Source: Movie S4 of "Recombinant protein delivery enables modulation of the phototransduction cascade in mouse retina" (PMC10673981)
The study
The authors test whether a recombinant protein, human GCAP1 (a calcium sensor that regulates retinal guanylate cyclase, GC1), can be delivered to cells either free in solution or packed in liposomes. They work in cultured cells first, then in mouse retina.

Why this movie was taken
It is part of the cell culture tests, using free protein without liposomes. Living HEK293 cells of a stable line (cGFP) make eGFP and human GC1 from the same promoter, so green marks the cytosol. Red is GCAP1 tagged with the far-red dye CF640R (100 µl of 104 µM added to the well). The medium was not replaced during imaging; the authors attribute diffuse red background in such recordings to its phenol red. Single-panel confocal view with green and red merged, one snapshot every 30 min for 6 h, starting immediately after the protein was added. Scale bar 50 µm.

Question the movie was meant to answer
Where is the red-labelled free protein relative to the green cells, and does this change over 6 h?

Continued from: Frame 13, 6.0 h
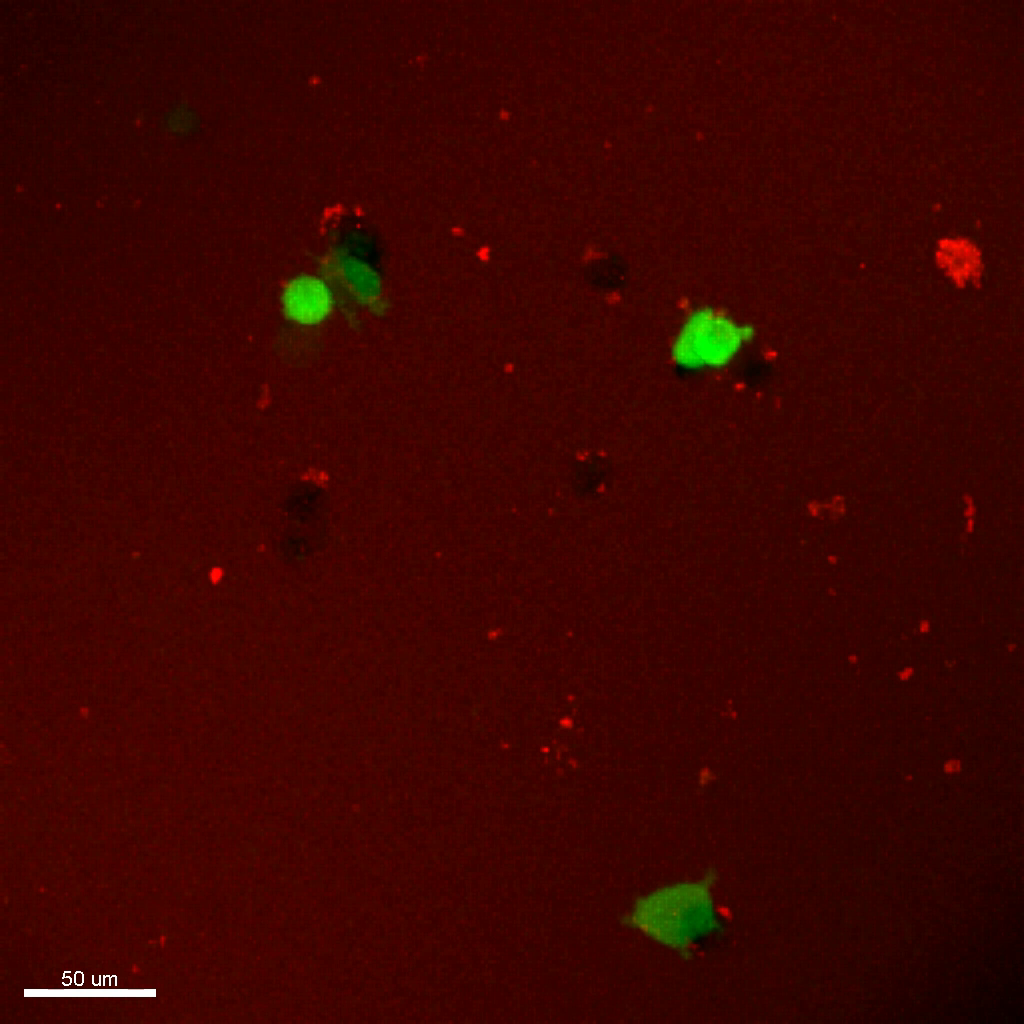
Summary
HEK293 cells keep eGFP in their cytosol and exclude the far-red haze in the medium, so added GCAP1 must cross a membrane to reach the cytosolic part of GC1. At 0 h the signal is mainly extracellular, as haze and sparse puncta. By 1 h puncta collect at cell borders, through binding of protein or aggregates and perhaps early endocytosis; their number rises about fivefold by 3-3.5 h, then levels off and falls slightly. From 2 h some cells carry GCAP1 as they move, while many puncta on open dish stay put. The cells repeatedly stretch and contract: the bright spindle is round by 3 h and is round again at the end, the dim spindle contracts between 4 and 4.5 h, and the formerly triangular cell retracts between 5 and 5.5 h; the last two begin to respread by 6 h. GCAP1 shifts with several of these movements, probably through cortical flow, adhesion or vesicle transport. At 6 h it remains in puncta and patches, mostly at cell margins or beside eGFP-negative neighbours, with no visible cytosolic filling.

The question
Partly answered. Free GCAP1 changes from mostly diffuse haze and sparse puncta (0 h) to more and brighter puncta, many at cell borders (1-3 h), and it stays associated with moving cells to 6 h. At 3 h about 40% of puncta lie within 6 µm of a cell, a zone of about 8% of the field. The 2, 4 and 4.5 h frames show best how cells carry it, in the two-patch cell. Relative to eGFP, GCAP1 lies mostly at margins, process tips or neighbouring dark cells, with only a few overlapping spots. No frame shows diffuse cytosolic entry: far-red signal over eGFP cell bodies stays below the surrounding haze throughout, with no steady rise. Haze above and below the cells could still hide a weak cytosolic signal, and a single view cannot separate surface-bound from endosomal protein. In the paper's free-dye movie of the same line, puncta are roughly a tenth as common or fewer, so the puncta here probably depend on the protein, not on the dye alone. Haze falls by about a tenth in both movies, and phenol red may contribute, so it cannot measure how much dissolved GCAP1 remains.

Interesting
First, eGFP-negative cells carry some of the largest GCAP1 patches. If they have silenced the shared promoter, attachment may not need GC1. I am moderately sure of the pattern but unsure of the cause, since some dark profiles could be out-of-focus or very dim parts of eGFP cells. A membrane dye, GC1 staining and parental HEK293 cells would test this.

Second, the two-patch cell keeps GCAP1 patches on its margin from about 1 to 5.5 h, at opposite ends from 2 h, with much smaller ones at 6 h. This suggests surface domains or clustered endosomes; the persistence is fairly certain. Surface quenching, optical sections, and endocytosis or actin inhibitors would distinguish them.

Third, the immobile eGFP-negative body brightens fastest over the first 2 h and levels off by about 4.5 h. It may be a dead cell whose exposed binding sites fill; my confidence is low. A viability dye and another labelled protein as control would test permeability and specificity.

